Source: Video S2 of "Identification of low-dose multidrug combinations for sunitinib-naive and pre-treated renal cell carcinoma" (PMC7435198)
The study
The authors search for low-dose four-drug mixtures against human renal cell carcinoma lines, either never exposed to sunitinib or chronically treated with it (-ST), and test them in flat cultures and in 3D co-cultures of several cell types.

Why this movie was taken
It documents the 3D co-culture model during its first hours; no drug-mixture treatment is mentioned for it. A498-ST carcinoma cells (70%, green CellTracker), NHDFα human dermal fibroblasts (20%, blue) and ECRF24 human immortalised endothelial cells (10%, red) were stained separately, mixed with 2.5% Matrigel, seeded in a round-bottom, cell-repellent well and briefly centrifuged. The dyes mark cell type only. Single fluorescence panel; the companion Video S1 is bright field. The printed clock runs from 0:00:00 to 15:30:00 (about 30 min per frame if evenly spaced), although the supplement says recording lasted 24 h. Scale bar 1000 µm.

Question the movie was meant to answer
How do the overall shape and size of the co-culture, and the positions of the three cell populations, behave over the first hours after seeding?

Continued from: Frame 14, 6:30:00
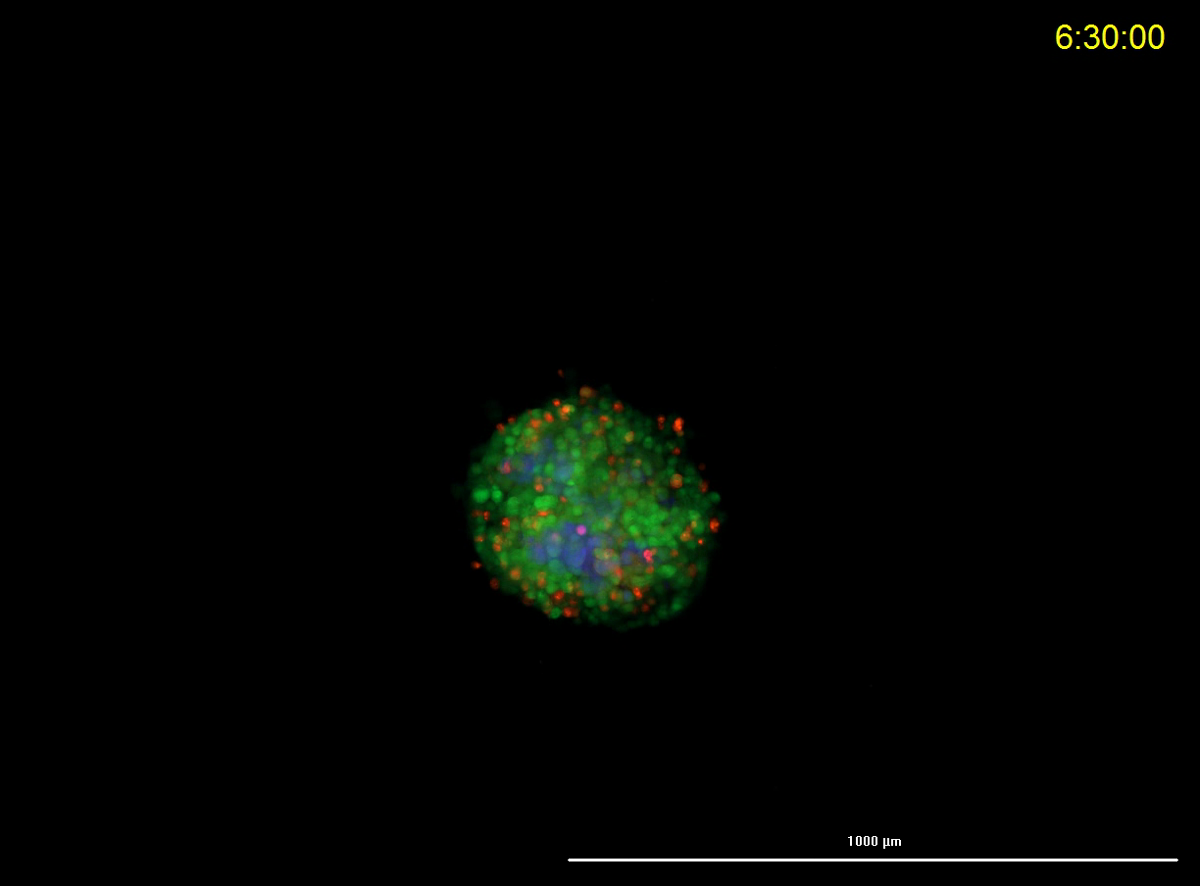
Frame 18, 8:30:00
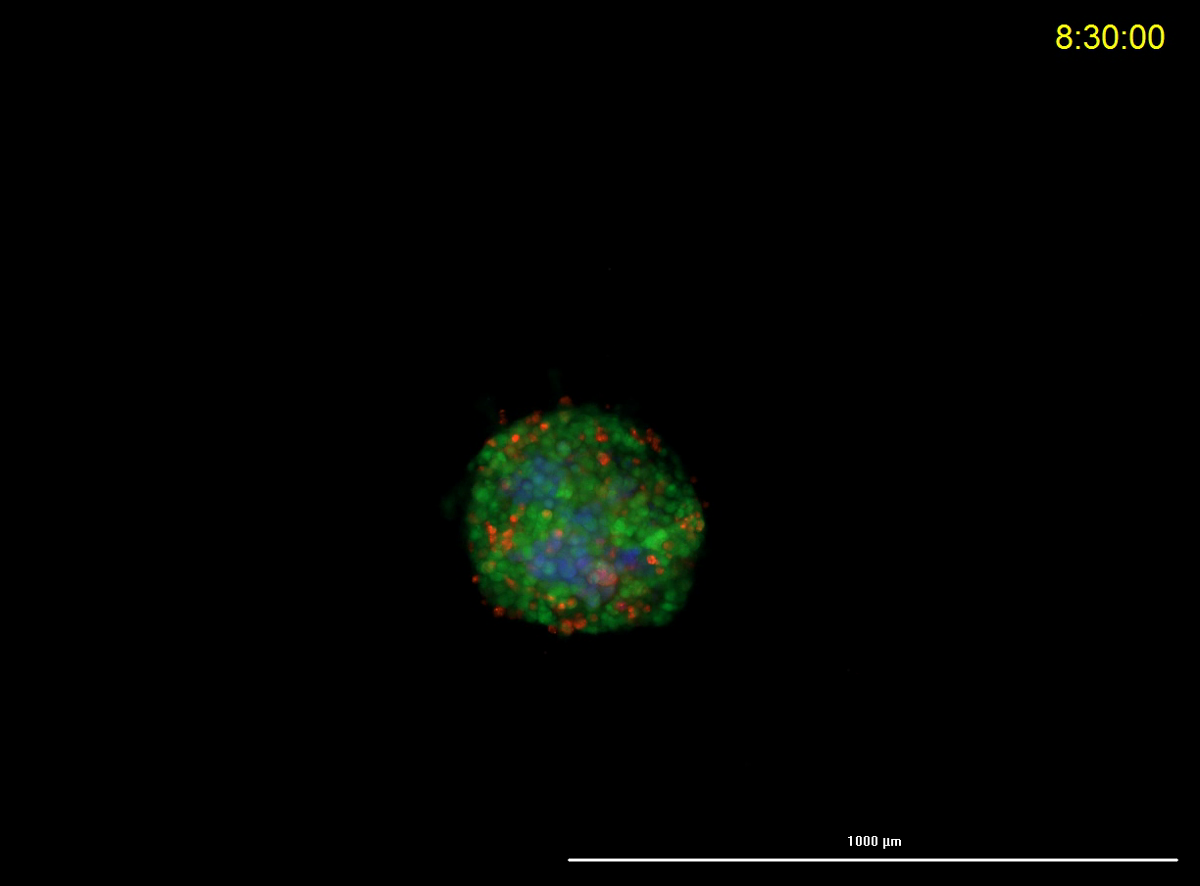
The co-culture keeps nearly the same plan-view size while tissue tension evens out its surface. Its projected area changes by only 1-3% over two hours, with axes near 400 × 385 µm. The upper-flank indentation fills progressively into a smooth arc, and the endothelial group protruding there is drawn into the margin, probably as neighbouring contacts enlarge and pull it inward. The companion bright-field movie shows a smooth dark contour now running around most of the mass, and carcinoma cells blend together more, consistent with outer cells sealing into a continuous surface. A lower corner persists. A few faint, translucent protrusions carrying weak carcinoma dye stand out from the upper margin from about 7:00; they may be blebs or loosely held cells.

Endothelial cells stay prominent near the periphery and increasingly sit in small groups on both flanks and along the lower rim. Mutual adhesion or crowding could gather them; no continuous lining or network is visible.

The two main fibroblast patches keep their places, while the fibroblast signal between them strengthens until it nearly bridges them. They are probably linking up inside the carcinoma mass, but a focus or depth change could reveal cells already there. The stray endothelial-dye speck is no longer distinguishable outside the margin, so whether it attached remains unresolved.

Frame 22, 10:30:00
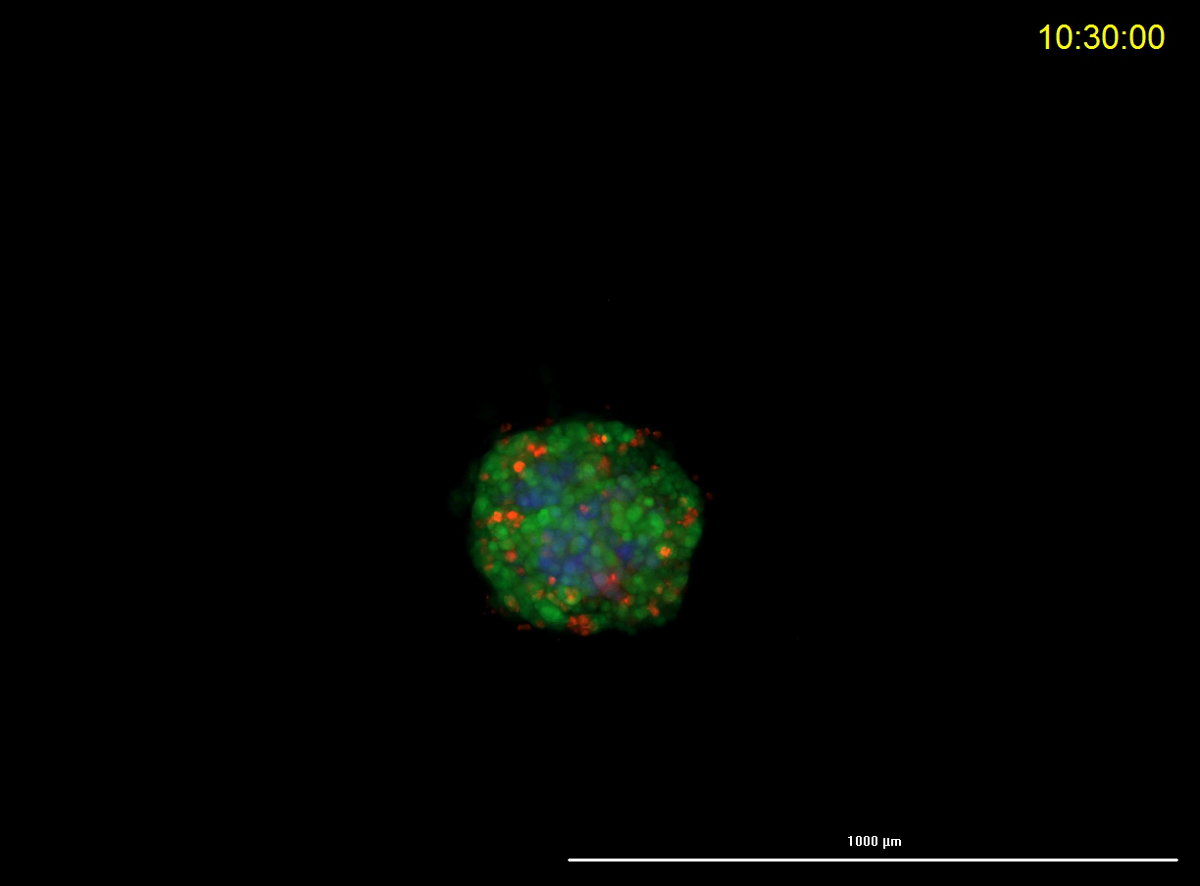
The co-culture is shrinking again after several stable hours: its projected area falls by about 5-6%, mostly because one axis shortens from about 385 to 357 µm while the other goes only from about 395 to 380 µm. Carcinoma cells blend further into a continuous mass, probably as contacts enlarge and cortical tension squeezes out remaining space, although tilting could foreshorten one axis. The outline does not become rounder. A shallow concavity appears on the lower flank by 9:30 and persists, and the top flattens, so local tension differs around the margin.

The main change inside is that the fibroblast patches join. The upper-flank patch, the central-lower patch and the signal between them now form one branched domain near the centre, covering about a fifth of the projected area. Fibroblasts probably cohere with one another more strongly than with the carcinoma cells around them, and their contraction may drive this second tightening, but the dyes cannot show force.

Endothelial cells remain in small groups on both flanks, with a tight clump at the lower rim. Most now lie around the fibroblast domain and only about a fifth of those in view lie in the deepest two fifths of the mass, although cells there may be blurred or hidden. Several sit at or just outside the margin, either weakly integrated or being excluded.

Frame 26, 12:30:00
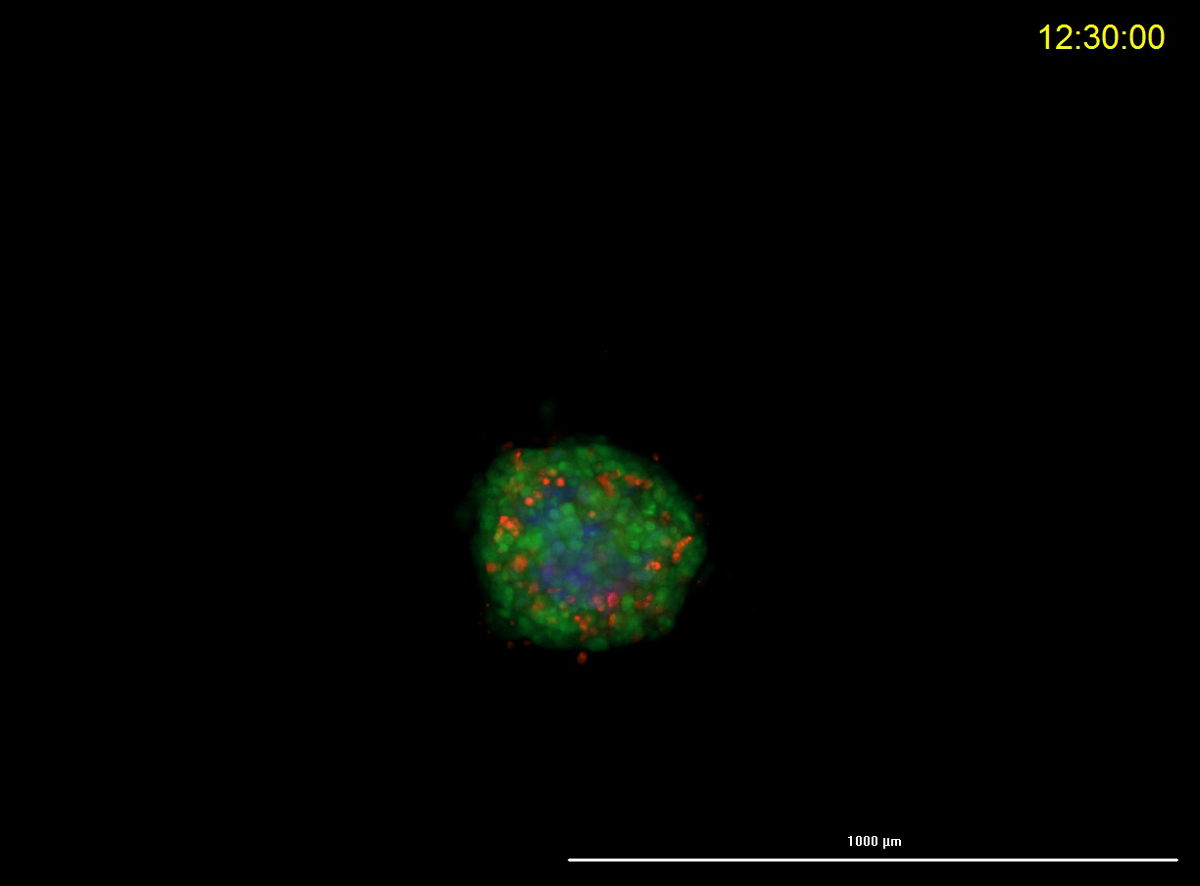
The co-culture is still tightening slowly while its cells sort further by depth. Its projected area falls by about 4-6% over two hours, with axes now near 380 × 345 µm. In the companion bright-field movie its core also passes less light, as expected if the mass is growing denser or thicker. The outline still does not round up: the lower-flank concavity opens into a straighter edge and the neighbouring flank tapers, as expected from uneven local tension or a slight tilt.

Endothelial cells move most visibly. Their share in the outermost fifth of the mass falls from about 30% to 13%, leaving a rim made mostly of carcinoma cells with many endothelial cells just beneath it. Carcinoma cells probably spread over them, or the endothelial cells draw inward; a change in the focused plane could contribute. The lower-rim clump breaks up: part of it remains inside, while one cell or small fragment bulges outward from 11:30 and lies just beyond the margin by 12:30, suggesting weak adhesion or expulsion. On the tapered flank, separate endothelial spots become a short row about 40 µm long, perhaps through mutual adhesion or elongation; it is not evidence of a vessel.

Fibroblast signal stays central and fills in, so the branched domain now reads as one continuous, hazier core.

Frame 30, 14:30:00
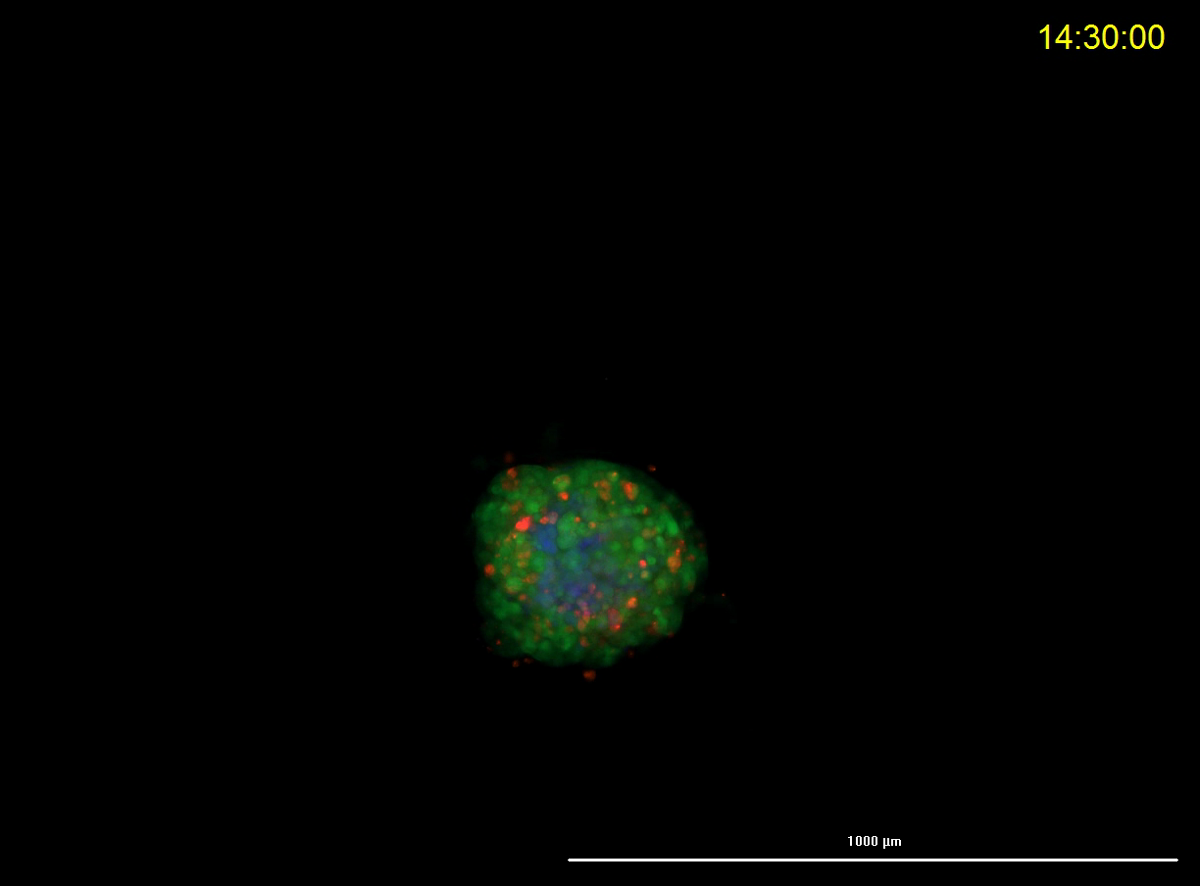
The co-culture's overall size is close to a plateau while its cells keep shifting locally. Its projected area falls by no more than 4% over two hours, so tension and the resistance of packed cells now seem roughly balanced in plan view, although its core still darkens slightly in the companion bright-field movie, which fits continued packing in depth. Carcinoma cells form a smoother, tighter-looking upper edge, as expected if their contacts enlarge, but the lower margin stays uneven.

Endothelial cells lie deeper on average: few remain in the outer carcinoma rim, and more now appear beside or over the lower fibroblast domain, by inward movement or a changed focal depth. The row on the tapered flank breaks into separate rounded spots by 13:30, so it was a transient alignment rather than a lasting structure. On the opposite flank, a loose endothelial group becomes one compact clump by 14:30, through mutual adhesion, crowding or overlap in depth.

The cell or fragment below the lower margin keeps its spacing as the mass drifts, and bright field shows it as a rounded bulge touching the margin, so it is probably still attached. Another tiny endothelial-dye fragment moves outward from the tapered flank after 13:30, at the tip of a translucent protrusion, so it is probably being carried rather than shed.

Fibroblast signal remains one connected central domain, with brighter spots inside it.

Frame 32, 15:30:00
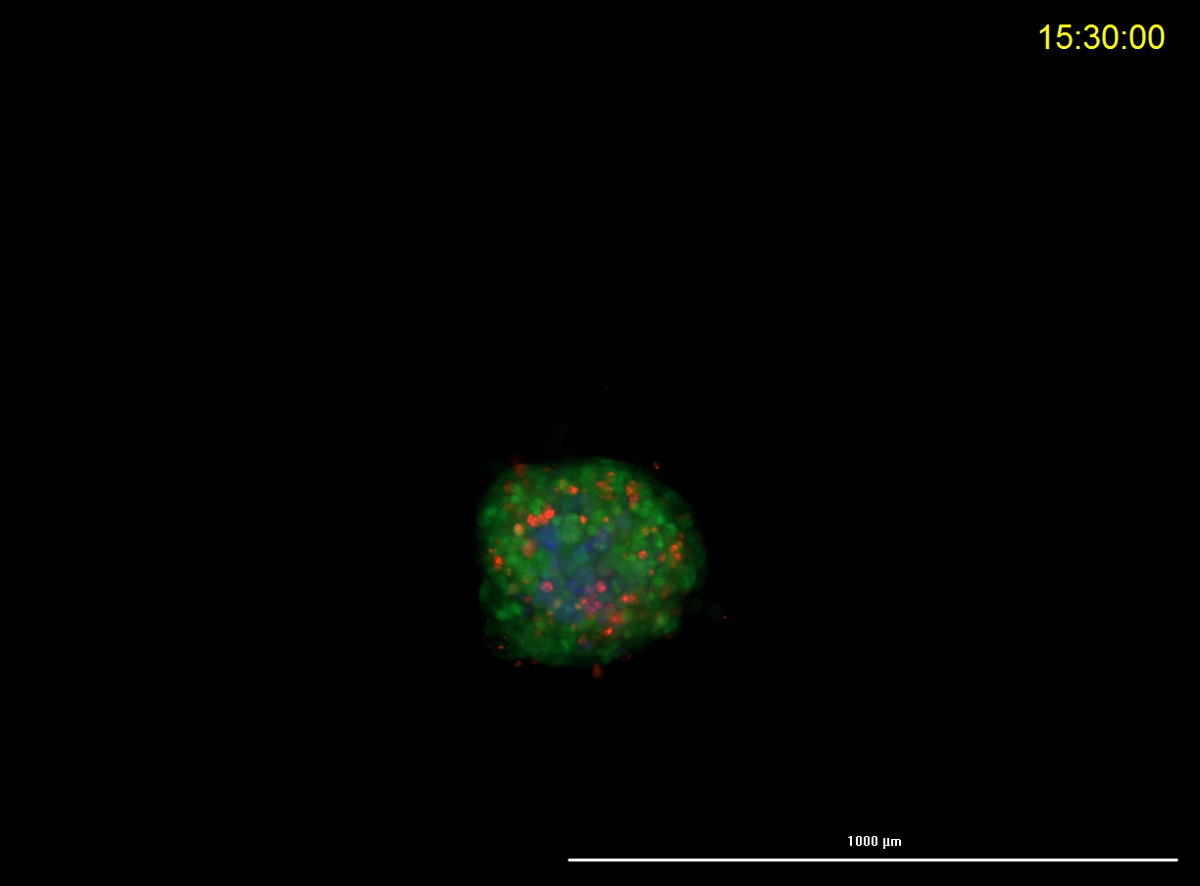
The co-culture stays at its size plateau, about 375 × 345 µm, while its cells keep changing places locally, so the packed mass still behaves somewhat fluidly. The compact endothelial clump and two cells next to it line up by 15:00 into a row roughly 45 µm long beside the fibroblast domain, and the row lasts to the end; attraction between endothelial cells or altered overlap in depth could explain this. Two rounded endothelial signals become clearer over the lower fibroblast domain, either entering it or coming into focus. The cell or fragment below the lower margin remains close by, and the tiny one beyond the tapered flank drifts about 35 µm along it rather than farther out, as the translucent protrusion beside it rounds up in the companion bright-field movie; this again argues against shedding.

Over the whole recording, projected area falls to roughly 40%, mostly within two hours. Separate fibroblast patches end as one central domain, carcinoma cells form the bulk and nearly all of the outer rim, and endothelial cells lie mostly between rim and core or over the core's lower part, without a lining or network: compaction with partial, still incomplete sorting.

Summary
The three cell types build a compact tissue by holding to one another and to dilute Matrigel in a well they cannot grip. Integrin-matrix links, cell-cell adhesion and actomyosin tension probably pull them together, while the curved well funnels loose cells inward. At 0:00 most carcinoma cells are round and separable in a ragged mass 600-650 µm across. The mass slides and contracts to about 435 µm by 1:30, halving its projected area, and its rim thickens first: at 1:00 the companion bright-field movie shows a dark ring around a paler centre. After 2:00-3:00 its area holds nearly steady to 8:30 while lobes draw in, notches fill and outer cells seal into a smooth contour. A second, slower tightening follows from 8:30 to about 12:30, removing roughly another tenth, and the mass then stays near 375 × 345 µm to 15:30, about 40% of its initial area. During these hours separate fibroblast patches merge into one central domain, and carcinoma cells come to form nearly all of the outer rim. Endothelial cells gather and disperse in small groups between them, and no lining or network appears.

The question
The movie answers the size and shape question clearly and the position question partly. The co-culture contracts fast, holds, tightens again slowly, then plateaus (0:00, 1:30, 4:30, 8:30, 12:30, 15:30). Its margin becomes smoother and more continuous but never a perfect circle. Carcinoma cells remain the bulk throughout. Fibroblasts start as many scattered patches, gather around two main ones by 4:30, and join into one domain by 10:30-12:30. Endothelial cells start scattered inside and at the rim; about 30% of those in view still lie in the outermost fifth at 10:30, but under 10% at 15:30. Sorting is therefore under way but incomplete. A single focal view hides thickness and buried cells, so neither volume loss nor true 3D positions can be established, and later changes up to 24 h are not shown.

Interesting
1. Fibroblast patches coalesce into one core (3:00-12:30) inside a carcinoma rim. In other aggregates the tissue with higher surface tension tends to end inside (PMC10403547), and fibroblasts formed the core of another carcinoma co-culture (PMC12731055), so NHDFα may be the most cohesive or contractile population here. Confidence is moderate for the pattern and low for the mechanism; cleared spheroids imaged in 3D, N-cadherin depletion and myosin II inhibition in fibroblasts alone would help.

2. The second tightening (8:30-12:30) overlaps with the joining of the fibroblast patches, and the core keeps darkening in bright field to 15:30. A connected fibroblast domain may pull the whole mass in, or both may simply follow growing cell contacts. Confidence is low, since timing alone links them; spheroids without fibroblasts, and light-sheet measurement of thickness, could test it.

3. Endothelial cells leave the outer rim after 10:30, and their small groups form and break up while the cells mostly stay rounded. In mesenchymal-endothelial spheroids, endothelial cells in the minority tended to gather at the periphery (PMC6315484), so covering by carcinoma cells may be the difference here. A few endothelial-dye particles instead stay at or beyond the margin, one at the tip of a translucent protrusion, so they may be weakly held, dying or stray debris. Confidence is low to moderate because focus could shift; depth-resolved tracking, viability reporters and VE-cadherin staining could distinguish these.

